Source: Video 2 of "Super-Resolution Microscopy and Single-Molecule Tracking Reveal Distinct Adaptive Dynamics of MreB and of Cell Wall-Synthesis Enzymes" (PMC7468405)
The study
The authors use super-resolution microscopy and single-molecule tracking in live B. subtilis to compare the motion of the actin-like protein MreB with that of the cell wall enzymes RodA and PbpH, in normal growth and under osmotic stress.

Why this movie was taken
It is an example of the raw data for single-molecule tracking of MreB. Rod-shaped cells carry an extra copy of MreB fused to YFP at the ectopic amyE site, induced at a low level (0.01% xylose) beside the normal MreB. Fluorescence (grey) reports YFP-MreB only; there is no cell outline marker. Cells lie under an agarose pad and are lit with a 514 nm laser, which is used first to bleach most of the YFP so that single molecules can be followed. It is unsure whether that first phase was cut from this file. Single panel, 20 ms per acquisition (50 frames per second), played at 50 fps; many frames in the file appear to be duplicates. No stress is mentioned in the caption. No scale bar or clock.

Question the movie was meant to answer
Where do YFP-MreB signals appear in the cells, and how do they behave over time at this time resolution?

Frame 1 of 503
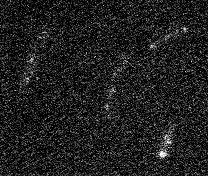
YFP-MreB is already concentrated in discrete patches within several rod-shaped B. subtilis cells, as expected of a protein that assembles rather than only diffusing. MreB is an actin-like ATPase. In other work it forms short, membrane-bound filaments that lie roughly across the rod and move around its circumference with the wall-elongation machinery, which includes the glycan polymerase RodA and transpeptidases such as PbpH. Wall synthesis drives that motion, at about 40 nm per second (PMC11208587), whereas unassembled molecules diffuse far faster. Acquisitions of 20 ms can therefore separate mobile molecules from those held in filaments, which should look almost still within any one second.

Here a low level of tagged MreB mixes with the native protein, so the signal samples the MreB pool rather than outlining whole filaments. Faint elongated signal marks perhaps four or more cells or short chains, with brighter foci along their length. The strongest focus lies near one visible end of a cell, but without an outline marker I cannot call it a pole. The fainter signal between foci could be diffusing or out-of-focus MreB. Several fluorophores probably still overlap, so bleaching looks incomplete, and one frame cannot tell a filament from a chance cluster or show motion.

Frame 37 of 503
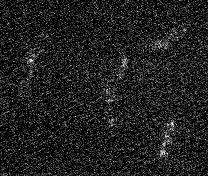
YFP-MreB shows two behaviours within about 0.7 s: some signal keeps to fixed sites while the rest redistributes along the cells. The end focus of the brightest cell stays in place but dims, as some of its few fluorophores bleach, go dark or leave. In the leftmost chain, one focus keeps its site almost throughout. In the cell with two end foci at the start, the long rod beyond the central chain, a focus appears along the rod within a frame or two and holds for roughly 0.35 s. It then slips about a quarter of a micrometre toward the end nearest the central chain within about 0.15 s, before giving way to a hazier patch. The end focus there fades and returns at the same spot, which fits YFP blinking, a molecule briefly leaving focus, or exchange at a shared site.

Wall synthesis would carry a filament only tens of nanometres in this time, so the fixed foci are compatible with MreB held in filaments, though they do not show circumferential motion. The slip is far too fast for that drive: either a molecule loosened and diffused, or another lit up beside it. The shifting haze, clearest in the central chain, is probably diffusing MreB. Overlapping molecules and noise prevent me from linking its spots into tracks.

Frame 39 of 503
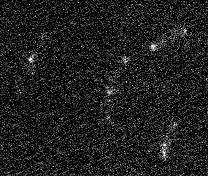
MreB's mobile fraction redistributes within about 40 ms, too fast for filaments driven by wall synthesis, which would advance only about a nanometre or two. In the long rod, which had the hazy patch, YFP-MreB signal sharpens one frame later into a focus closer to the visible cell end, and is more compact there in the next frame. Probably a diffusing molecule, blurred during one 20 ms exposure, slowed or bound at the membrane or a filament. A different molecule leaving a dark state or entering focus would look the same, and two frames cannot establish lasting binding.

In the brightest cell, with several foci along its length, signal gathers toward one end while the spot at the other end weakens, which fits mixing of mobile molecules plus blinking. By contrast, the bright focus of the leftmost chain and the end focus of the central chain stay essentially in place, supporting a slower, held population.

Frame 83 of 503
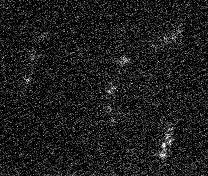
YFP-MreB keeps returning to a few sites while molecules exchange or flicker there, over about 0.9 s. In the long rod, two sites are occupied together for most of the interval, one at the end nearest the central chain and one about two fifths of the way along. Early on, a spot appears to step from the first to the second over about 0.1 s, roughly a micrometre, which suits a freely diffusing molecule and not a filament; separate molecules lighting in turn would look similar. By the last frame the near-end focus is gone, leaving haze toward the other end.

In the central chain, the end focus alternates between two spots a few tenths of a micrometre apart, and a second focus near the chain's bend fades and reappears close to where it was. Such recurrence probably marks filaments holding labelled molecules. In other work MreB subunits stay bound for minutes (PMC11208587) and YFP blinks quickly (PMC4571581), so dark states may explain many gaps better than unbinding, though neither is measured here.

In the leftmost chain, the focus loosens after about 0.1 s into a patch beside its site, while a second site farther along fills and recurs to the end. The brightest cell still redistributes signal along its length, probably because a few partly mobile molecules overlap. No circumferential motion is resolved.

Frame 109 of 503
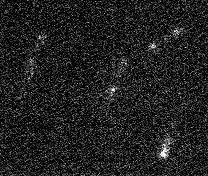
One MreB population now looks convincingly held while the rest keeps moving inside the same cell. In the cell beyond the central chain's end, YFP-MreB sharpens into a focus at the end nearest the chain and is seen there in every later view, for at most about 0.34 s. Over that time, signal further along the same cell alternates between a smear and a compact patch. The focus is probably one or a few molecules captured in a membrane-bound filament, and the smear freely diffusing MreB. Wall synthesis would carry a filament only around 10 nm in this time, so stillness cannot tell a driven filament from a stalled one.

The central chain's end focus, steadier until now, vanishes, returns briefly, then stays diffuse. Its second focus fades and reappears at nearly the same site, again fitting blinking or replacement there. In the brightest cell, the end focus strengthens and the whole cell's signal rises slightly with it, so molecules have probably left dark states or come into focus, rather than only bleaching or shifting within the cell.

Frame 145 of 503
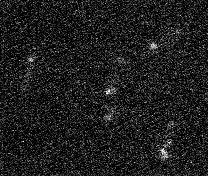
One cell now gives the best evidence that YFP-MreB is held at a site while other molecules sample the rest of the same cell. In the cell beyond the central chain's end, the focus nearest the chain is present in every sampled view, now for up to about 1.1 s in total, though it flickers. Alongside it, a broad patch stays toward the far end for about 0.4 s, then smears, signal briefly sharpens mid-cell, and little is left at the end. A driven filament would cover only tens of nanometres in that time, so directed motion could still be hidden.

The leftmost chain's smear resolves into a focus. Signal just beside the site shifts onto it within about 0.1 s and then stays there in nearly every frame, about 0.4 s, which looks like capture of a mobile molecule, though two molecules lighting in turn could mimic it. The chain's second focus also recurs. Further along the central chain, a nearly empty region gains hazy, wandering signal, probably loosely confined MreB, whether newly arrived or emerging from a dark state. The brightest cell keeps its end focus and also holds a second site a little farther in for a few tenths of a second.

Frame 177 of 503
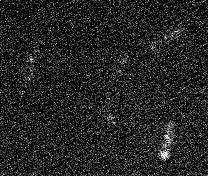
The leftmost chain joins the long rod as a strong case for held YFP-MreB. Its focus is present at the same site in nearly every frame, about 0.64 s, blurring once into a short smear while faint signal shifts along the rest of the chain. One or a few molecules probably sit in a membrane-bound filament there, though repeated capture at that site would look alike.

In the cell beyond the central chain's end, the near focus weakens, returns sharply, then dims, but it stays at its site through most frames, so the holding favoured earlier still stands. Its far half, nearly empty before, refills within about 0.1 s and stays populated, much too fast for synthesis-driven filaments; diffusing or recovering molecules fit better.

In the central chain, the second focus spreads and fades. A new compact spot lights just beyond the bend and holds for about 0.3 s before it too is lost, consistent with blinking or brief binding. The brightest cell's end signal dips, then becomes compact and strong again, so bleaching alone cannot explain its fluctuations. Circumferential motion remains unresolved.

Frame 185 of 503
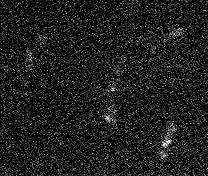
The strongest YFP-MreB site proves less stable than it seemed, as the brightest cell's signal redistributes within at most about 0.16 s. Its end focus stays strong, then weakens sharply over the last views, while a patch farther into the cell, seen briefly earlier, becomes its brightest feature. Several molecules probably unbound, bleached or went dark at the end while others bound or slowed inside. A driven filament would move only a few nanometres in this time.

In the central chain, a smear condenses into a focus midway along and stays there about 0.1 s, probably a captured molecule. At the chain end farthest from its neighbouring cell, the bright spot shifts sideways, but both positions are occupied together in between. That suggests two molecules alternating rather than one circling the cell.

The leftmost cell's focus recurs at its site but ends smeared, so lasting holding there remains unproven. The neighbour beyond the chain loses its near focus, leaving far-end haze.

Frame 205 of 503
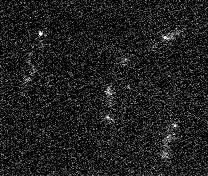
A single YFP-MreB molecule lights up at a new site while the rest of the pool keeps moving, over about 0.4 s. In the leftmost chain, the recurring focus sharpens once more and is then lost within about 0.04 s. Shortly afterwards a very compact focus appears at the chain's tip, beyond that site, in one 20 ms step and keeps the same place and nearly the same brightness for the last 0.14 s. No approach is visible beforehand, so a bound molecule leaving a dark state is likelier than one seen arriving.

The neighbour beyond the central chain smears along its length, yet a focus keeps sharpening at one mid-cell site, suggesting binding or blinking there. The brightest cell loses its interior patch within about 0.1 s and its end focus returns, so the loss noted earlier was temporary.

In the central chain, the end farthest from that neighbour stays occupied, its peak shifting across the rod and back between two fixed spots. That is far too fast for synthesis-driven motion, so alternating or locally mobile molecules fit better.

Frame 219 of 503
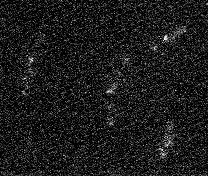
One YFP-MreB molecule stays anchored at the tip of the leftmost chain, then goes out in a single step. It keeps its place and nearly constant brightness for the whole time it is lit, about 0.4 s counting its earlier appearance, and is lost between two successive 20 ms frames with no smear beside it. One step on and one step off is what a single fluorophore gives, so bleaching or a dark state is likelier than release, and the binding probably outlasted the signal. Meanwhile, MreB returns to the older site further along the same chain, with haze and patches shifting around it, probably the mobile pool.

In the central chain, the focus nearest the isolated brightest cell stays at one site for about 0.14 s, then gives way to haze. That bright cell loses the spot at the end facing the chain and concentrates signal toward its far half before spreading again.

In the long rod, the inner focus blurs and re-forms at its site, while a weak spot twice appears at the end nearest the central chain, so both of its earlier sites still take up molecules.

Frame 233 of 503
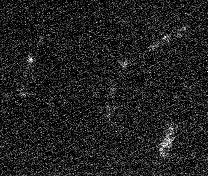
Held and mobile YFP-MreB still share each cell. In the long rod, the inner focus blurs along the rod, then re-forms and stays at its site for about 0.18 s, weakening at the end. Signal thins on one side and appears on the other, including faintly at the end nearest the central chain. Mobile molecules probably sample both sides while one or a few are bound there.

In the leftmost chain, weak signal at the old site sharpens into a compact focus in the last few views as the rest empties, consistent with capture or one molecule recovering from a dark state. A midway spot in the central chain lasts about 0.18 s, then is lost.

The isolated brightest cell concentrates signal at one inner site for about 0.2 s, then forms an oblique band before spreading. That band could be a filament, but overlapping molecules are likelier given its speed.

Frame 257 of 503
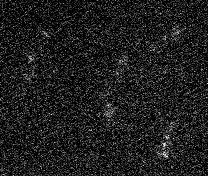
YFP-MreB stays with a few fixed sites while the mobile pool reorganises between them, over about 0.48 s. In the cell that formed the oblique band, the band is gone by the next view, supporting overlapping mobile molecules over a single filament. Signal then concentrates repeatedly at two sites, one at the visible end and one farther in, sometimes both at once. These are probably places where filaments hold molecules, though blinking would produce the same recurrence.

The internal focus of the long rod supports this: it smears once, recurs weakly at its site, becomes very compact near the end of the interval, then weakens as haze gathers to one side. The site is seldom empty for long, so this looks like one site held with flicker and passing molecules around it, rather than a series of separate brief captures.

In the leftmost chain, the compact focus dims but keeps its site in most frames. Along the central rods, foci give way to long smears, almost vanish, then reappear as haze within about 0.08 s, as expected of diffusing or blinking molecules. Slow filament motion remains unresolved.

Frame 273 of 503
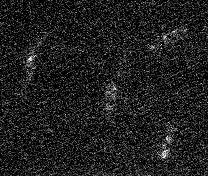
YFP-MreB again keeps to particular sites while mobile molecules cross between them, over about 0.32 s. The long rod shows this best: its internal focus appears, gives way to a full-length smear with a spot at the tip farther from the central rods, then returns sharply at its old position, blurs and re-forms. Return to one site after dispersal favours a filament that holds molecules there, with blinking of one bound molecule also possible. The leftmost chain's focus wavers but keeps its site and ends stronger than it began, so molecules probably arrived or left a dark state.

In the central chain, a compact focus nearest the long rod holds for nearly 0.2 s and disperses. In the chain's other part, signal builds toward the far end, then occupies the opposite half within about 0.06 s, as expected of diffusion.

The isolated cell keeps its end site occupied, and briefly shows a zigzag row of spots. Its rapid loss suggests separate molecules rather than a helical filament.

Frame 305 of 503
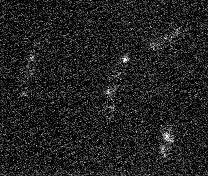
MreB's mobile pool keeps remodelling while a few sites regain molecules, over at most about 0.64 s. In the isolated cell, YFP-MreB occupies the visible end through six successive views, then dims sharply there in the last, as the inner site becomes the cell's strongest signal. Loss from binding, bleaching or a dark state at the end, with capture or recovery inside, explains this better than a filament moving between sites: wall synthesis would carry it only tens of nanometres.

In the central chain, a loose patch nearest the long rod spreads into a long, thin smear, then a very compact focus appears in the last view at nearly the same place. One or a few molecules probably bound or turned bright there, but a single view cannot show lasting anchoring.

The long rod's internal focus returns twice, then gives way to signal nearer the central chain and finally a smear. The leftmost focus persists for about 0.3 s, disperses and weakly recurs, again fitting reversible capture or blinking.

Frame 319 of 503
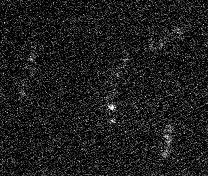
YFP-MreB changes its main binding place in the central chain within at most about 0.28 s, most probably by exchange of molecules rather than transport. The focus nearest the long rod weakens at the next view, turns diffuse, recurs faintly and is lost, so the binding suggested earlier was brief. In the chain's far part, weak signal sharpens in the last view into a very compact focus, with a second spot nearer the tip that was already there one view earlier. Both sites held faint signal beforehand, so capture of local mobile molecules is likely, though recovery from a dark state would look the same. Wall synthesis would move a filament only around 10 nm in this time.

The isolated cell switches its strongest signal from the inner site to the visible end, then back, before spreading along its length, which supports two recurrent capture sites sampled by a mobile pool. The leftmost focus disperses and returns at its site, while the long rod ends hazy.

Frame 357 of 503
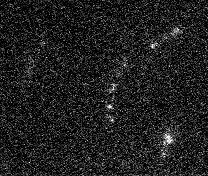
MreB's held population now shows best at two sites, over about 0.76 s. In the central chain's far part, the very compact YFP-MreB focus flickers and blurs, and mobile-looking spots wander away along the rod, but signal is back at the same site within a few frames each time and is compact again at the end. That is closer to steady occupancy with blinking and passing molecules than to isolated brief captures. In the long rod, a focus at the end nearest the central chain builds up about 0.25 s into the interval and then stays for roughly 0.5 s, to the end, while signal elsewhere shifts from smear to a patch at the opposite end. Molecules probably bind at the first site while others diffuse past.

The isolated cell brightens by about 40% overall, at two adjacent spots, then dims and gathers at its inner site. That rise needs dark-state recovery or refocusing, not redistribution alone. The leftmost chain's focus disperses, leaving mostly haze. Slow filament motion remains unresolved.

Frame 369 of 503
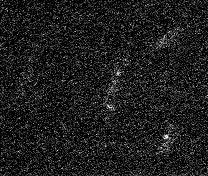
YFP-MreB leaves one held site and narrows onto another within at most about 0.24 s. In the long rod, the focus at the end nearest the central chain stays sharp for roughly another 0.12 s, fades and is lost. The opposite patch meanwhile spreads into a smear that fills mid-rod. Bound molecules probably bleached, went dark or unbound there. If unbinding, they could have joined the mobile pool, though no departure is visible.

In the isolated cell, the inner site stays occupied. Signal scatters along the cell at the next view, gathers again, then shrinks to a compact focus in the last three views as the surroundings dim. One or a few anchored molecules probably remain as overlapping ones leave or bleach.

In the central chain's far part, the focus disappears twice and returns at the same site, supporting the repeated capture or blinking proposed earlier, while the tip spot soon weakens. A second focus nearer the long rod is present in the last two views, too briefly to show lasting binding.

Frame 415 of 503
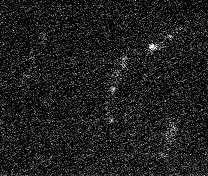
YFP-MreB leaves a long-occupied site in the isolated cell and repeatedly reoccupies one in the long rod, over about 0.9 s. The isolated cell's inner focus persists for roughly 0.8 s while surrounding signal rises and falls, then loses about half its strength between two successive frames and ends as dim haze. So abrupt a loss favours bleaching or a dark state of one or a few bound molecules, although sudden release into the mobile pool is not excluded.

In the long rod, the site nearest the central chain sharpens, smears, refocuses, empties as haze occupies the far half, then regains its strongest focus, all at essentially one position. This supports a persistent capture site, probably a filament, though blinking remains possible.

In the central chain, the focus nearer the long rod lasts about 0.5 s before dispersing. The far focus flickers and is lost. Late on, a compact spot lights just beyond the bend for about 0.1 s and goes out, while a midway focus beside it, at a site faintly marked earlier, lasts to the end. The leftmost chain shows mainly shifting haze.

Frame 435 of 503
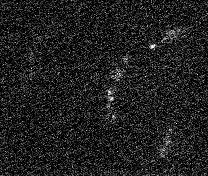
YFP-MreB stays captured at one site in the long rod while molecules around it keep moving, over about 0.4 s. The site nearest the central chain is occupied in every view, dimming and sharpening in place, as signal in the rod's far half shifts between spots, streaks and a broad patch. This repeats the long occupancies seen at the same site earlier, though exchange or blinking between views could be hidden.

The isolated cell, reduced to haze before, abruptly gains two foci. The inner one returns to the site that had gone dark, holds for roughly 0.25 s, then spreads into an oblique patch and dims. Its sudden return to the same place suggests molecules that stayed bound and left a dark state, or came into focus, and its spreading suggests release or surrounding mobile molecules.

In the central chain, the midway focus weakens and is lost. A spot farther along recurs for about 0.2 s, then vanishes as two close foci appear between these sites and hold for the last two views. Separate capture or recovery events explain this better than filament transport, which would cover only around 10 nm or slightly more.

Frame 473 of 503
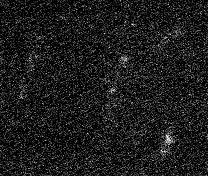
YFP-MreB leaves the long rod's capture site for the second half of the interval, about 0.76 s in all, while other sites keep refilling. The focus nearest the central chain dims, then becomes compact again as the rod's far half nearly empties. It is then lost and gives only weak flickers afterwards. Bleaching, a dark state or unbinding could each explain that loss. The haze and thin streaks that remain are probably mobile MreB.

In the central chain, one of the two close foci is lost, while the other's site loses and regains compact signal. A second site, nearest the long rod, holds signal in nearly every view, blurring once, and is now the steadiest site in the field. This fits molecules held by a filament, with blinking or some exchange.

The isolated cell alternates between haze and a bright patch at one site, ending with a second spot nearby, so it still holds unbleached MreB. The leftmost chain shows only faint, shifting signal, too sparse to reveal binding.

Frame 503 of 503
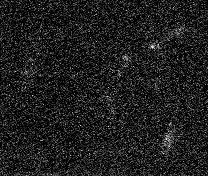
YFP-MreB reoccupies the long rod's capture site while the isolated cell's bound signal gives way to a mobile-looking pool, over about 0.6 s. In the long rod, the site nearest the central chain regains faint signal, empties as haze fills the far half, then sharpens, weakens and ends as a bright focus. The earlier loss was therefore temporary, through dark states or unbinding and replacement.

In the central chain, the focus nearest the long rod disappears as a patch forms slightly farther in. A long smear follows, then the focus returns for the last three views, dimming at the end. Spots farther along appear only briefly, probably passing or blinking molecules.

The isolated cell's bright patch spreads by the third view and stays diffuse. The leftmost chain has lost its foci but keeps faint haze, which fits bleaching of its bound molecules.

Overall, the movie supports MreB held at a few fixed sites, for anything from tenths of a second to about two seconds with flicker, beside a fast mobile pool. The long rod's site has kept its place within a few tens of nanometres over the whole 10 s, so its occupant is not a single filament travelling at the usual synthesis-driven speed. Slower or occasional motion elsewhere remains unresolved without linked tracks.

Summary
MreB divides its time between a held state and diffusion. In other work, membrane-bound filaments hold subunits for minutes and are carried around the rod by wall synthesis at about 40 nm per second (PMC11208587). Tracking of YFP-MreB elsewhere finds about 60% slow and 40% freely mobile molecules (PMC11279060). In this 10 s movie, in which every frame is distinct, YFP-MreB formed compact foci that kept their sites for a few tenths of a second to about 2 s with flicker, while haze in the same cells rearranged within 0.02–0.1 s.

Foci returned to old positions: one site in the leftmost chain until about 6 s, the long rod's end facing the central chain from 0 to 10 s, a second site farther along that rod, several in the central chain, and two in the isolated cell, the visible end dominating until about 6 s and the inner site from then on. Signal fell by roughly a third in the leftmost chain and the isolated cell and late in the long rod, probably mainly by bleaching, but hardly at all in the central chain.

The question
Largely answered. YFP-MreB appears as a few foci along rods and near their visible ends (frames 1, 145, 357), with haze or smears between them (frames 233, 503). Foci stay still, flicker, vanish and recur at nearly the same sites, while other signal shifts within tens of milliseconds (frames 37–39 and 257–273). This is what a held and a mobile population would produce. Blinking, bleaching, focus changes and overlapping molecules prevent me from measuring binding times or population sizes, and most vanishings may be the fluorophore's rather than the filament's. Directed circumferential motion is not seen. It would be too small to see in most foci's lifetimes. Poles and septa cannot be assigned without an outline.

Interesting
First, the long rod's end site keeps its place within a few tens of nanometres for 10 s, when one driven filament should have moved about 400 nm. It may be a paused filament (in other work MreB is paused about a fifth of the time, for about half a minute, PMC11208587), a static assembly, or a zone refilled by successive molecules. The stillness is fairly certain, the cause is not. The companion movie of YFP-PbpH also has bright sites that stay put for seconds, one of them throughout, so stillness alone does not identify an MreB filament. Photostable labelling with linked tracks, with wall synthesis blocked or not, would test it.

Second, this focus lies near a visible end, although MreB filaments rarely enter poles in other work (PMC5854468). It could mark a septum, the edge of the cylinder or a clump of tagged protein. My confidence is low. A membrane dye, an FtsZ marker and a functional fusion at the native locus would help.

Third, one molecule at the tip of the leftmost chain switches on and off in single steps, 0.4 s apart (frames 199–218), without moving. Measured against it, each cell or chain carries the light of only about three to seven molecules, less any autofluorescence. Most foci are therefore probably one or two molecules, and their lifetimes are limits set by YFP, not binding times. Spacing the exposures further apart would separate bleaching from unbinding.

